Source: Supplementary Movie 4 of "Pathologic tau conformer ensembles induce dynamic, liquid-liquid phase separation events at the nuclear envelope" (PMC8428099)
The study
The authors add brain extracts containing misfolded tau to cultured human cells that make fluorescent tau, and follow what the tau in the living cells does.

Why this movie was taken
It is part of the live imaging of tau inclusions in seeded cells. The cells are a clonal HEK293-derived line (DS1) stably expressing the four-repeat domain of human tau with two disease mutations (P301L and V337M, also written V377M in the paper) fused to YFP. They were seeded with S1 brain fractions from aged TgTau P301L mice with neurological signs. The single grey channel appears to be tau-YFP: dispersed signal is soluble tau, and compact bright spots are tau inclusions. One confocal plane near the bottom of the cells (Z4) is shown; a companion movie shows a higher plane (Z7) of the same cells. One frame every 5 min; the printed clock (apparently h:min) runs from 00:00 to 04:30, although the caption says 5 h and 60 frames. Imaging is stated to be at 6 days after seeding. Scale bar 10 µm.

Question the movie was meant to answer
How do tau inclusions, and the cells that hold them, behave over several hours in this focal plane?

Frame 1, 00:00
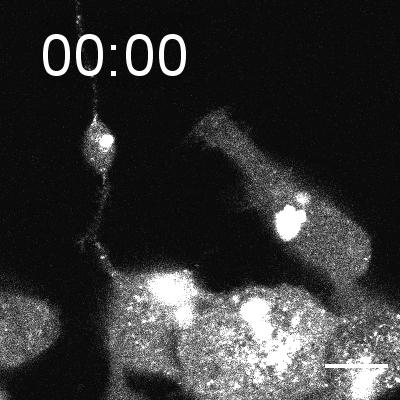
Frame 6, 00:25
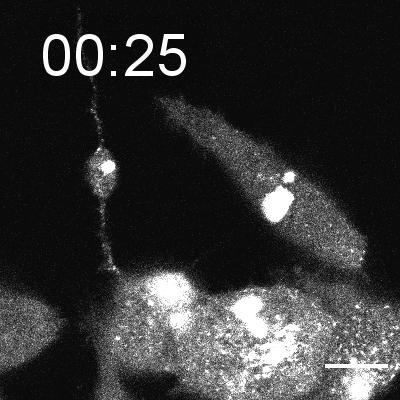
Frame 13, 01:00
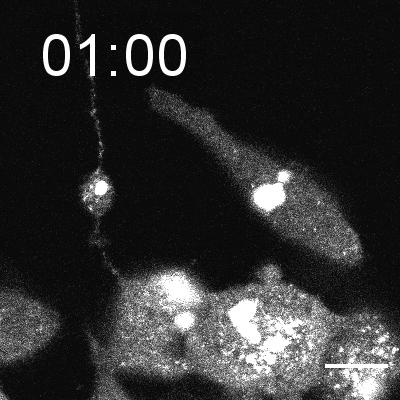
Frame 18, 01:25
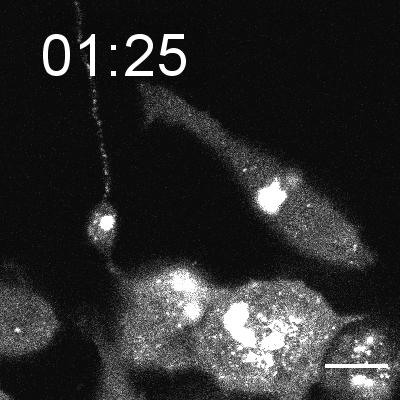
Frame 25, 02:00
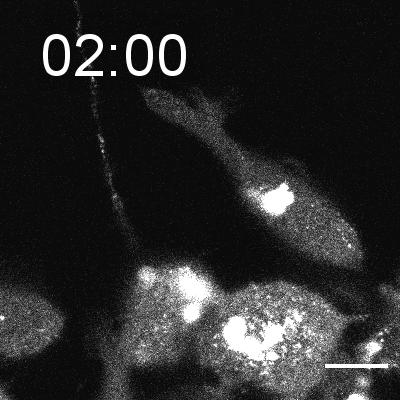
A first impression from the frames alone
A tau inclusion much wider than the thread slides along it in a swelling and enters the cell body, while the thread stays behind. Seen: the inclusion, inside a tau-containing swelling, travels toward the cell. By 01:40-01:45 it is at the cell margin, then lies inside it. The thread behind stays attached and becomes longer and straighter, and beads on it barely move. Inference: this is not reeling-in of the whole thread, so local transport, membrane flow or pressure must carry a body far wider than the tube. Transfer from another cell is the authors' reading. The donor end is outside the field, so a cell retrieving its own aggregate is not excluded.

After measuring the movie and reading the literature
Tau clump slides down thread into cell
In one filmed event, a lump of tau in a bulge several times wider than the thread carrying it crept along that thread and into a cell in about 100 minutes, while most of the thread behind it stayed in place.

Three things this movie cannot test come first. The far end of the thread is out of view, so the source cell is unknown. There is no membrane or cytoskeletal marker and no inhibitor, so the driving force is unknown. Whether the thread ahead of the swelling is reeled in was tested without an answer.

What is seen is one event. In the lower plane a tau inclusion inside a swelling of about 8.5 by 4.9 µm travels 14.6 µm in 95 minutes toward the clustered cell, with a pause midway, and is inside the cell outline by about 01:45-02:00. The higher plane shows the same path and entry, so focus or drift cannot explain it. The inclusion then joins the aggregate beside the nucleus.

The first reader's key claim was that the thread behind does not come along. It largely holds. Beads behind the swelling stay near fixed positions. Trailing texture fits zero shift better than the swelling's own shift in 6 of 7 large steps and in 11 of 11 overlapping comparisons three frames apart, but only 7 of 11 two frames apart. Some beads move, one of them backwards. Whole-thread reeling-in is unlikely rather than excluded.

The inference that local transport, membrane flow or pressure must be responsible goes too far. The leading thread shortens and a side branch on it moves toward the cell, so the receiving cell may be pulling from the front.

In Movie 7, an inclusion just outside an upper cell joins a rod-shaped aggregate, crosses in a swelling and enters a lower cell. That is 1 of 3 other seeded fields. The strand behind it fades before entry and cannot be tracked, so the thread staying behind is counted only once. Movies 8 and 9 showed no wide swelling by eye. The unseeded movie is too crowded to be a strong control.

The source paper already presents this inclusion as nanotube transfer in Fig. 1b and the Movie 7 event in Supplementary Fig. 1; Supplementary Fig. 2 shows no such event. Travelling 'gondolas', and bulges at cargo wider than the tube, are known. Tau fibrils in nanotubes have been tracked at 2.83 µm/min, about 18 times faster. What is left is one measured, slow tau example of a known kind of transport.

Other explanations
1 and 2 concern how it moves, 3 and 4 where it comes from, so the figures are not exclusive.
1. The whole thread is reeled in. Against: zero shift beats the swelling's shift in 6 of 7 and 11 of 11 comparisons, and the bead tracks are near flat. For: only 7 of 11 at 2-frame lag. About 0.07.
2. The receiving cell pulls in the leading segment and swelling, and trailing thread is drawn out of the swelling. For: the side branch moves toward the cell and the swelling shrinks. The leading-thread test cannot decide. This is a form of sliding. About 0.35.
3. A cell retrieves its own process or fragment, leaving a retraction fibre. For: the top of the thread is off-field, no membrane marker. Against, indirectly: in Movie 7 the inclusion begins just outside another cell. About 0.35 for this movie.
4. A droplet is phagocytosed. The paper says some planes look this way. Against: Z4 shows continuity with the thread and a tapered base after entry. About 0.05.
5. Focus, drift or repeated frames. Two planes, a fixed thread position and no duplicated frames exclude it. Under 0.02.

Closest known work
Nearest: PMC8428099 (source; passages opened). Same inclusion, same transfer claim; no thread kinematics.
PMC6627088 (passages opened): review of 'gondolas' travelling along nanotubes, integral to the membrane, fusing with the end body and releasing contents. Very close in form; lipid vesicles and urothelial cells, not tau.
PMC6334941 (passages opened): theory of solid bodies in membrane tubes. Says bulges at cargo wider than the tube are observed, and has leading and trailing tubes stationary. Not tau.
PMC5096005 (passages opened): tau fibrils moving in nanotubes at 2.83 ± 1.99 µm/min (n=17), about 18 times faster; exogenous fibrils in neuronal cells.
PMC7721367 (passages opened): endogenous tau RD-YFP aggregates pass by contact and lie in nanotubes; no bulge movement found in those passages.
PMC9336677 (opened; none of my search words found): review.
Left as new: the measured slow sliding of one wide tau-bearing bulge against its trailing thread.

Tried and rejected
- Leading-thread texture correlation to separate sliding from reeling-in ahead of the swelling: no clear peak; left open.
- Movie 7 as a repeat of the stationary thread: the strand is too faint to track and fades before entry; claim withdrawn, only the carriage is kept.
- Shrinkage as proof that tau is laid into the thread: confounded by falling signal and saturation.
- Single-pair shifts: too noisy.
- The inclusion dims in Z4 at entry while Z7 keeps it bright, so this is a focus effect, not loss.

